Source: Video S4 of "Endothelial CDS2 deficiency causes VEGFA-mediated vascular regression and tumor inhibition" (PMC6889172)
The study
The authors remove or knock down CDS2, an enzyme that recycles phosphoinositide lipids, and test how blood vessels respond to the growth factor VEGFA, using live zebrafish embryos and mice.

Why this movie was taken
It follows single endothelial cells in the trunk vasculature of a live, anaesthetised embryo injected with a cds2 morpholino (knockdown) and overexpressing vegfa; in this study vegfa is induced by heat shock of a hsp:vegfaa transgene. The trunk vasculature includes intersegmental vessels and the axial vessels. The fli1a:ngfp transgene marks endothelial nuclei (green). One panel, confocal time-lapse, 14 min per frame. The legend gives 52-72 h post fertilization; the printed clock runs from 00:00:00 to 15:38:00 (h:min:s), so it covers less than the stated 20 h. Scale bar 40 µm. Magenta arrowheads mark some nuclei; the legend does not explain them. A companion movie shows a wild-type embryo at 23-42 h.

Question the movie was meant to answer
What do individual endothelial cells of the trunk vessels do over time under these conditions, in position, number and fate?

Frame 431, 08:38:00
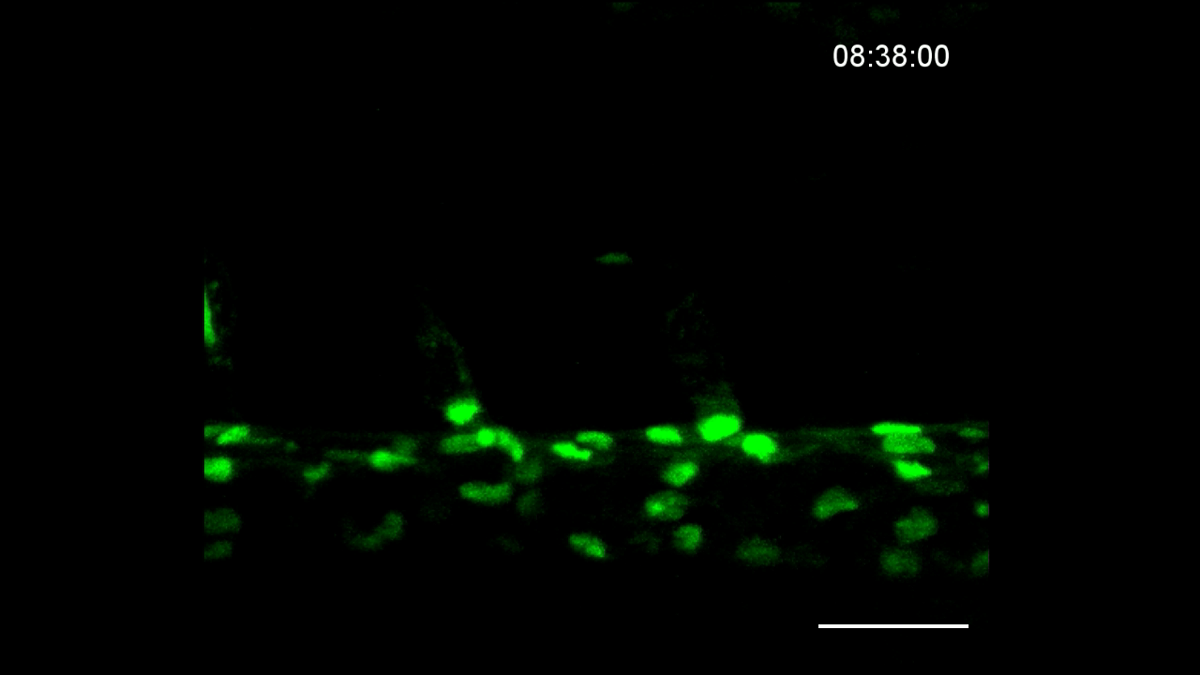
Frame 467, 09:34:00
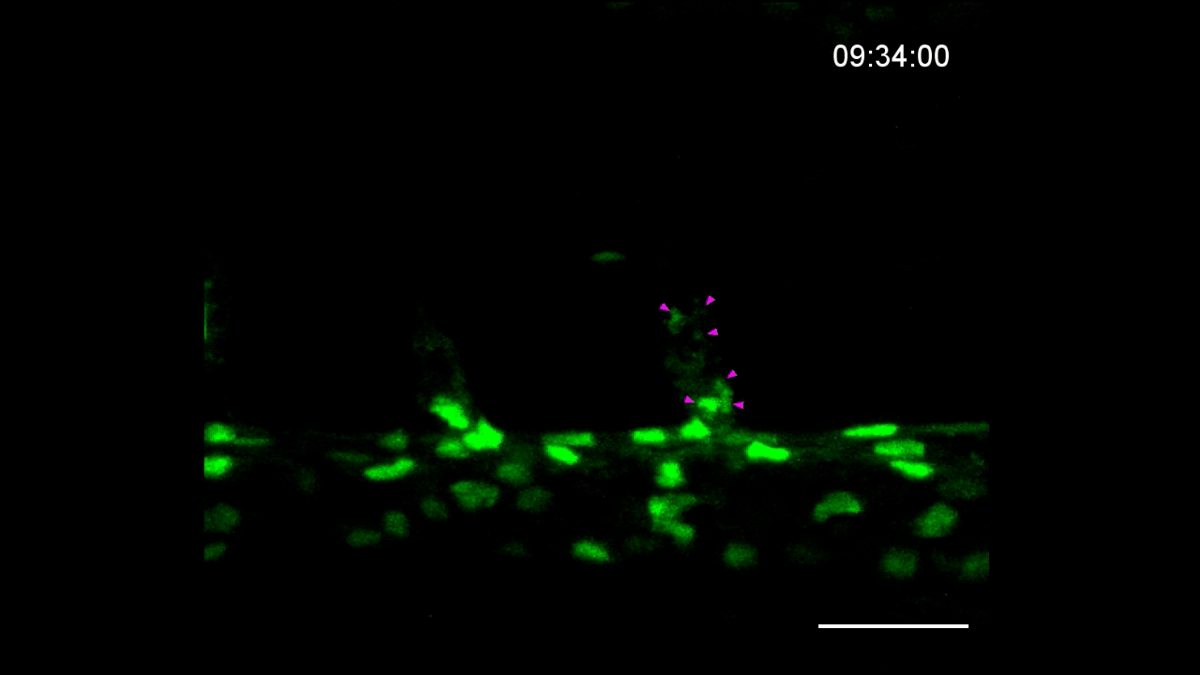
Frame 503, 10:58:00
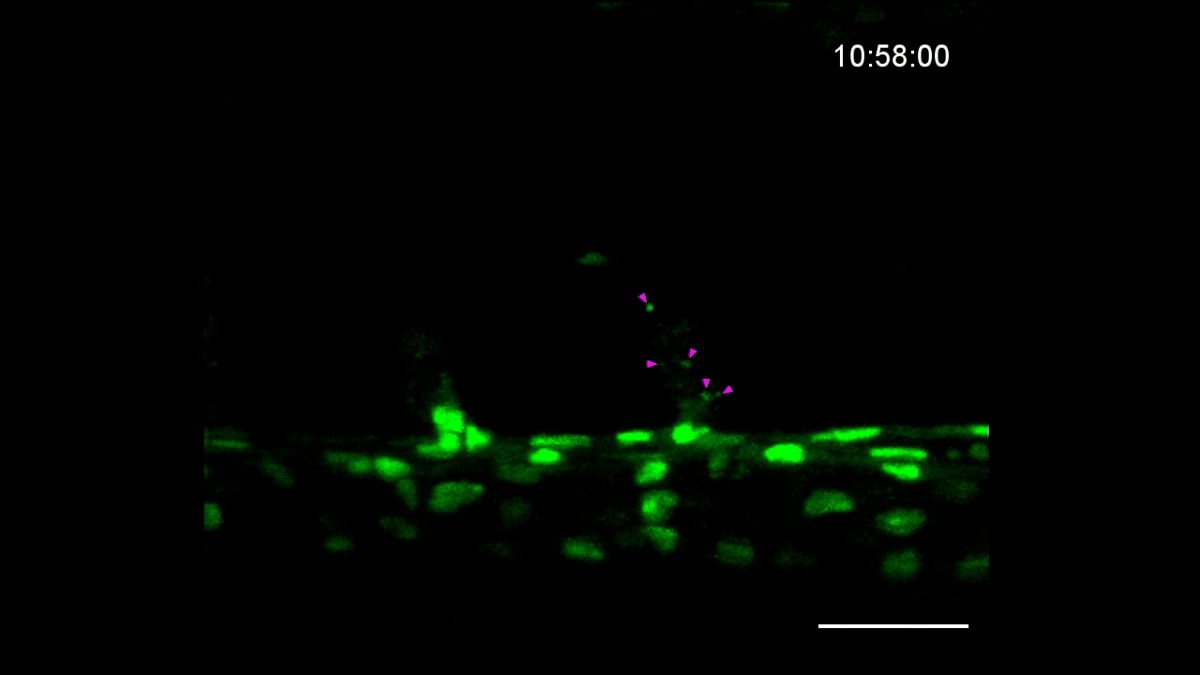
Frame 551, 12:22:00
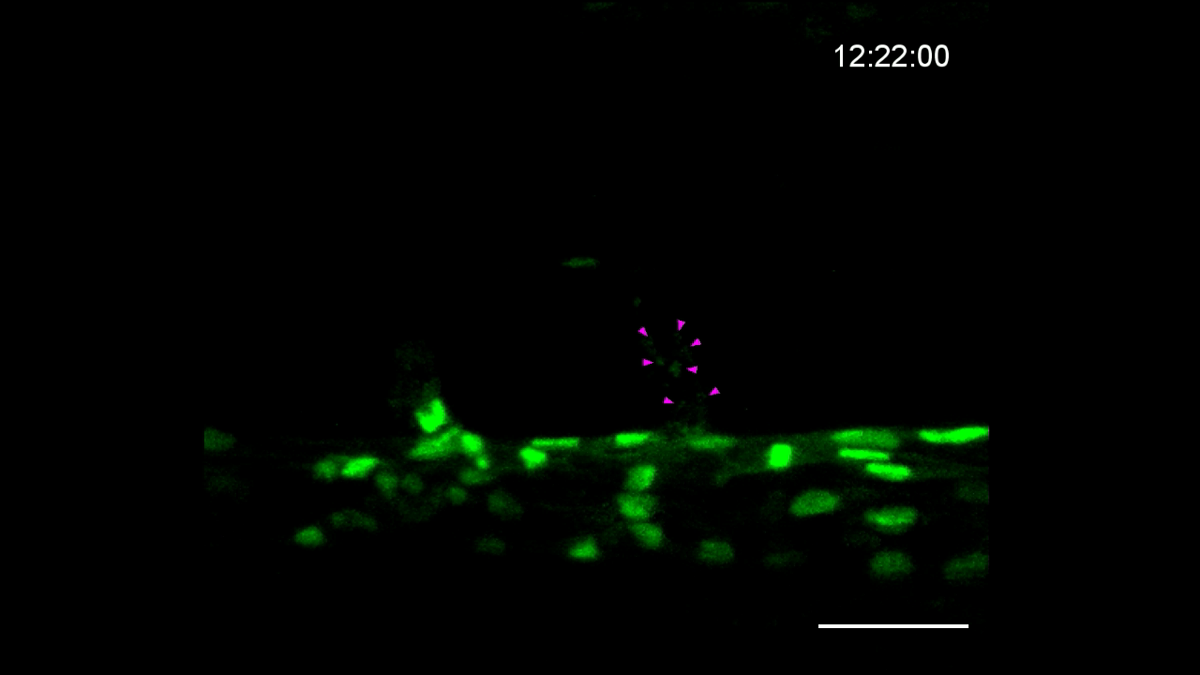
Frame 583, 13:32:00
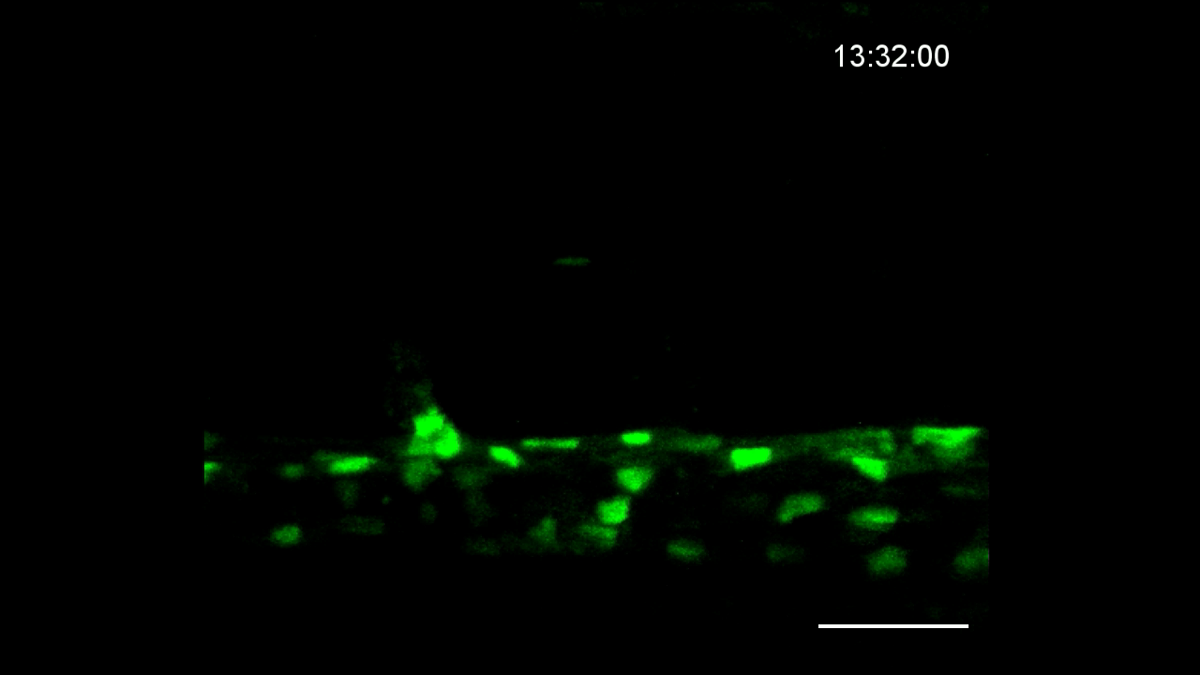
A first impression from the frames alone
An emptied sprout appears to last as long as its root cells live. Seen: after the middle ISV's upper nucleus disappears by 08:38, a faint sprout outline remains above the intact root nuclei for about 7 h, to the last frame, appearing only to shorten slowly. The right sprout also kept an outline for hours without nuclei, but lost it after its root cells broke up, and nothing is visible there by 13:32. Each breakup at the right root put fragments along the sprout. Inference: the remnant is the elongated body of a living cell whose nucleus sits at its base, and not a dead sheath. Regression would then have two steps: nuclear withdrawal, then loss of the cell arm by slow retraction or root-cell death.

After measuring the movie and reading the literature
Retreating vessel sprout keeps a cell-filled stump
In two shrinking vessel sprouts of one fish, the faint stump above the base nuclei is probably the stretched-out body of cells rooted there, because both sprouts filled with label when a base nucleus released it; whether the stump lasts only as long as those cells live rests on one sprout of each kind and is untested.

Trunk vessel sprouts retreat in cds2-depleted zebrafish embryos with excess vegfa. The first reader saw an emptied sprout leave a faint outline and proposed that it is the arm of a living cell with its nucleus at the base, lasting as long as that cell. The decisive tests, single-cell membrane labelling and root-cell ablation, cannot be run on these movies.

The observation holds in both sprouts that can be followed. After the middle sprout's upper nuclear signal goes at 8:38, an outline lasts to the last frame, 7 h later. Away from bright nuclei its visible area and pixel brightness show no trend, but fixed boxes and summed signal do fall, so it is not strictly constant. Its tip comes down about 1 um/h, partly image drift and partly together with the root nucleus. The right outline stands above root nuclei for over 6 h and goes within about 2 h of a second break-up at 11:40. A ten-frame average finds only specks afterwards.

The best support is an event the first reader did not use. In 2 of 2 sprouts a root nucleus loses its label and the sprout fills with it within 14 min, at 5:50 on the right and 6:46 in the middle, each alone. Wild-type cells do the same at the authors' marked divisions, filling the thin tail. So the sprout at that time is cytoplasm continuous with a root nucleus. The middle event looks like division, one nucleus to two; the right count is ambiguous.

The lifetime claim is weak: one surviving and one lost sprout. Against it, the right outline dimmed about sevenfold before any break-up and outlived the first one, perhaps because two cells share the sprout. That the filled cell at 6:46 is the later middle remnant is inferred.

Video S1, without nuclear label, shows arms that shorten (one from 87 to 47 um) and bursts leaving fragments. It fits living arms but not a fixed length, and cannot test nuclear order.

The paper reports reverse migration, bursting, about 65% apoptosis and almost no proliferation. The passages and figures read do not describe the remnant or nucleus-first withdrawal. One likely division, and one possible, qualify the last statement without overturning it. The nearest paper, PMC4401640, already describes migration, process retraction and final loss of processes in zebrafish trunk vessels, even with a regressing cell that divides; PMC4401649 and PMC8318303 show late cytoplasmic extensions. This is a new setting for a known sequence, with an untested idea that the arm falls when its root cell dies.

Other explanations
1) Dead sheath, matrix or adsorbed GFP: about 0.08. For: speckled texture, slow dimming. Against: filling from the root nucleus and loss with cell break-up. 2) Body of another cell, such as an aortic cell or a non-filling neighbour: about 0.15. For: at 6:04-7:28 on the right a speckled strand lies beside the filled one. Against: aortic nuclei survive the loss. 3) Halo of the bright root: under 0.03; outline is over 3.2 um away and shaped, control box zero. 4) Filling is nuclear rupture, not division: about 0.25. Against: nuclei re-form; the middle root nucleus appears to become two by 7:00-7:14 (1 of 2); on the right the count is ambiguous. Cytoplasmic continuity holds either way. 5) On the right, slow fading and dilution rather than death removed the outline: about 0.3 as a contribution, given the dimming before 9:20 and a black level clipped to zero.

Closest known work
Nearest: PMC4401640 (opened): migration and process retraction, then final loss of processes, shown in zebrafish ISVs with fli1a:nEGFP, including a viable regressing cell that later divides. Same: nucleus and body withdrawal, late processes, division. Differs: normal pruning, almost no death. PMC4401649 (opened): nuclei leave and a last cytoplasmic extension resolves; no death. PMC8318303 (opened): nucleus migration with retraction of the extension. PMC3795766 (opened): 1-2 of 3-4 cells die, rest migrate. PMC6031709 (opened): 8 of 55 brain pruning events with apoptosis. PMC4610218 (opened): division in trunk sprouts. Left as new: the cds2/vegfa setting, a nucleus-free stump lasting hours in 2 sprouts, and the untested link of its loss to root-cell break-up.

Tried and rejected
Halo of the root nucleus; image drift (registered; part of the apparent shortening); global brightness change at filling (only one sprout brightens at a time); right outline hidden below threshold (ten-frame average), though display clipping to black could still hide a very weak one. Dropped: a claim that arm length stays constant as a rule, since Video S1 arms shorten. A dorsal landmark track failed and signal conservation at release is unreliable because nuclei are saturated. Right tip heights in a check are clipped by the crop and were not used. A check failed with a coding error. Searches: checks.

